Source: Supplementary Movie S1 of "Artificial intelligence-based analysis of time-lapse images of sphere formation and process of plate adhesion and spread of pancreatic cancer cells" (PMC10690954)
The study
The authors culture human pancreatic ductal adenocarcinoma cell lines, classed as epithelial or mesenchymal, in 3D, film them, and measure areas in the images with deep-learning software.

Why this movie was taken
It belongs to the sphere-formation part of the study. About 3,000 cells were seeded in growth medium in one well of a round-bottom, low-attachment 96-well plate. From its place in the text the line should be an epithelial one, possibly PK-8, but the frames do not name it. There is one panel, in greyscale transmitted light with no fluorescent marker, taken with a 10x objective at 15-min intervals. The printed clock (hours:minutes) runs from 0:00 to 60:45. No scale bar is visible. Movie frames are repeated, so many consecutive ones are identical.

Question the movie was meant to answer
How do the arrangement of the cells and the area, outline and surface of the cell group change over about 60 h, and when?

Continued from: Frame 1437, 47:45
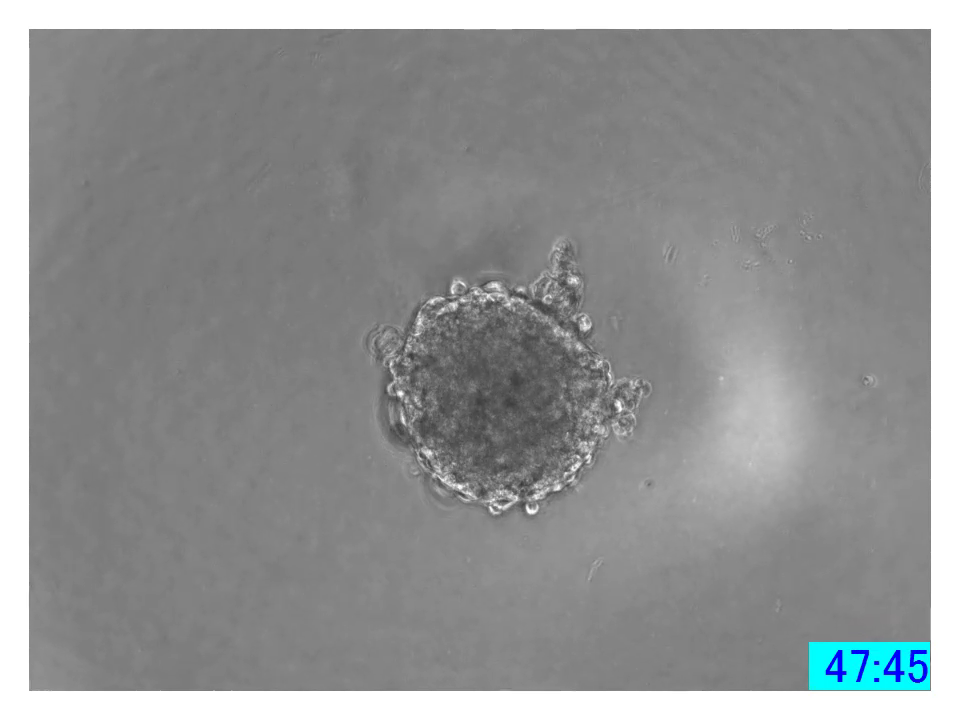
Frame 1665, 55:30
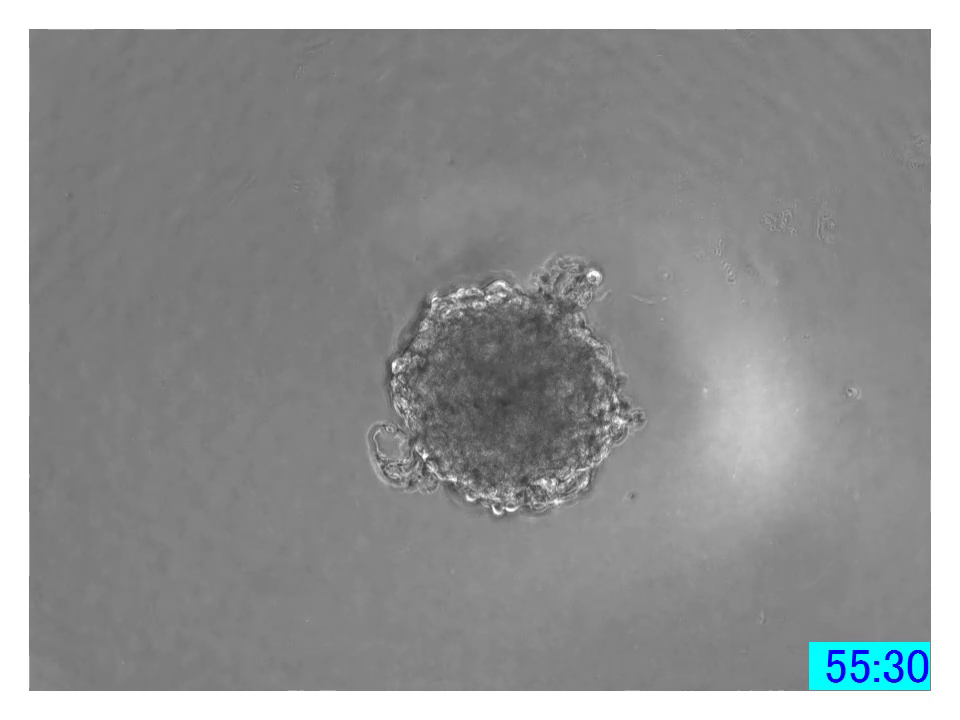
The pancreatic cancer spheroid stays compact and roughly round, with its area up by only about 5%, within the variation of its edge, but its interior also darkens further, which favours a slow gain in mass or thickness over flattening alone. The flattened stretch between its two tufts becomes convex from 51:45, as expected if surface tension evens out the contour, although a slight tilt could do the same.

The bright round cell beside the larger cluster draws against the rim at 51:45 and blends into the surface beads by 54:00. This supports my suggestion that it held on to the spheroid. The smaller tuft also dwindles after 50:15, so some loose cells may be joining the surface, but shedding or movement out of view is possible.

On the opposite flank, vesicles and granular cells appear blurred at 50:15, then sharpen by 50:45, probably emerging from beneath the body. The marginal cells below barely move, arguing against a simple turn in the plane. A rounded, granular sac forms among them from about 52:15 and clears into a large thin-walled one by 54:30, probably a swelling bleb or merged vesicles. The larger cluster persists but broadens, still unincorporated.

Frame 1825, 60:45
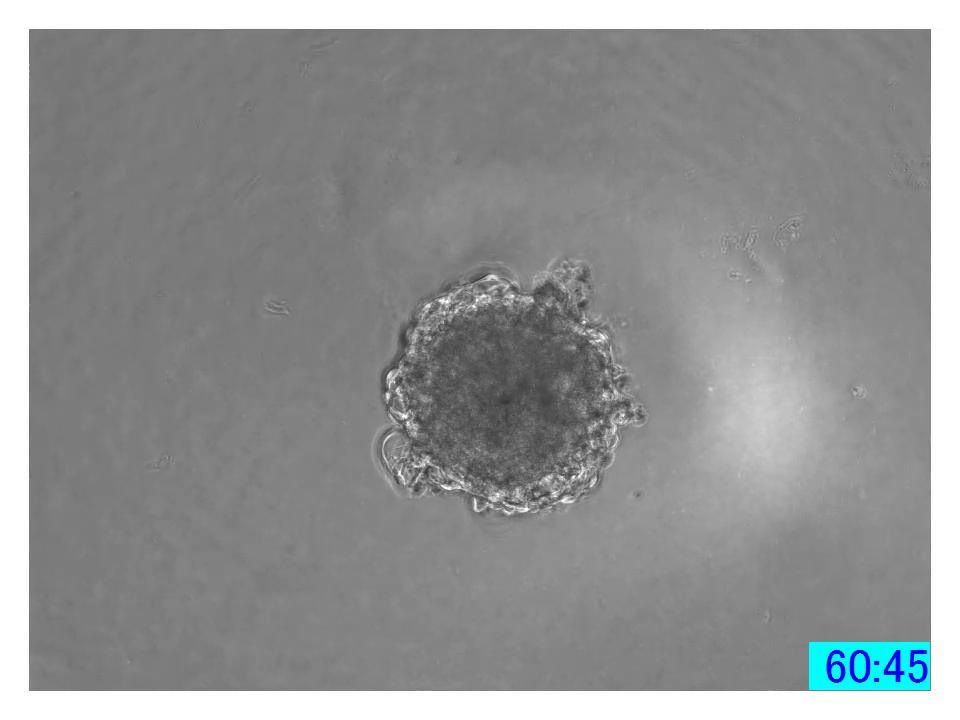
The pancreatic cancer spheroid ends the movie compact and roughly round, its area up by perhaps another few percent, again close to the variation of its edge, while visible remodelling is concentrated at its surface. The bright outer band looks deeper and several cells thick in places, though focus contributes. The thin-walled sac on the flank splits into two lobes by 58:00, is a single clean sphere from 58:45 to 60:15, then stretches along the body as an elongated sac by 60:45 rather than emptying. Near the smaller tuft, a vesicle-like sphere appears by 57:00 and is no longer distinct at 59:45. These changes over one to a few hours fit repeated blebbing or vesicle merging, although movement around the body could hide some spheres.

The bright cell at the larger cluster's tip is gone by 57:45, probably shed, lysed or moved out of focus. The cluster's base darkens by 58:45, suggesting thicker overlap with the body, but its tip still projects, so incorporation is incomplete.

Overall, cohesion reduces area mainly before 12:45. The outline then holds to about 24:30 and enlarges slowly, by roughly a fifth to a quarter, while the interior darkens. Net growth is therefore likely but not proven, because division, death and thickness remain unmeasured.

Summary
Pancreatic cancer cells denied a surface to grip use one another instead. Gravity and the curved well gather about 3,000 rounded cells into a loose disc (0:00). For about an hour the disc barely shrinks, then neighbours bunch into chains and gaps open (1:30). The linked network retracts, fastest between 1:30 and 2:15, probably stacking cells into layers. By 7:45 cell outlines have merged into a thick body, the last cleft closes by about 9:00, and shrinkage nearly ends by 12:45, at under a tenth of the starting area. E-cadherin and actin are needed for this in other epithelial lines (PMC6361217), but neither is visible here.

The compact state then changes slowly. Area holds from 12:45 to about 24:30 while the interior goes on darkening, so the body is probably still thickening or packing. From 24:30 to 60:45 small rises add up to roughly a fifth to a quarter more area, and the interior darkens further. Spreading into a thinner body would not darken it, so slow growth is the likelier reading. Loose cells and thin-walled vesicles turn over at the surface throughout.

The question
The cells pass from separate spheres to linked chains (1:30), a ragged aggregate (3:15) and a rounded, compact spheroid (7:45 to 12:45). Area falls more than tenfold, mostly before 7:45, levels off, then drifts upward from about 24:30. The outline is lobed at 3:15 and nearly round by 9:00. The surface smooths early but stays beaded, and becomes slightly rougher late, with a deeper outer band and projecting tufts.

The movie answers the arrangement and early timing clearly. It answers late area and surface only partly, because focus shifts the edge, attached cells blur what counts as the body, and the starting disc is cropped. Thickness, and so volume, is unseen. The pace belongs to this culture: in another movie of the same study the cells form a ragged sheet until about 15 h and are still notched at 20 h.

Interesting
1. Large thin-walled spheres swell, persist for hours and vanish or change shape at the flank. One loses its round outline between 16:00 and 16:45, yet keeps a granular body until 31:15 and then flattens to a pocket by 32:30. They could be blebs of dying cells or fluid-filled vesicles. I am confident they turn over, but unsure of their origin. Membrane and viability dyes, with fast confocal imaging, would separate these.

2. The cluster beside the body touches it for tens of hours and pivots on its base, yet remains incompletely incorporated at 60:45. Its cells may be dying or poor in adhesion molecules; I am moderately sure adhesion is weak. Viability dye and E-cadherin staining, or adding freshly labelled healthy cells to a mature spheroid, would test this.

3. The body enlarges after compaction as its interior darkens. In spheres of the epithelial lines PK-1 and PK-8, the proliferation marker Ki-67 is confined to the periphery (PMC7990961), so division in the outer layer is a plausible source; relaxation, or a changing core, could contribute. I am fairly sure of the enlargement, not its cause. Volume imaging with EdU, cleaved caspase-3 and a myosin inhibitor would help distinguish them.

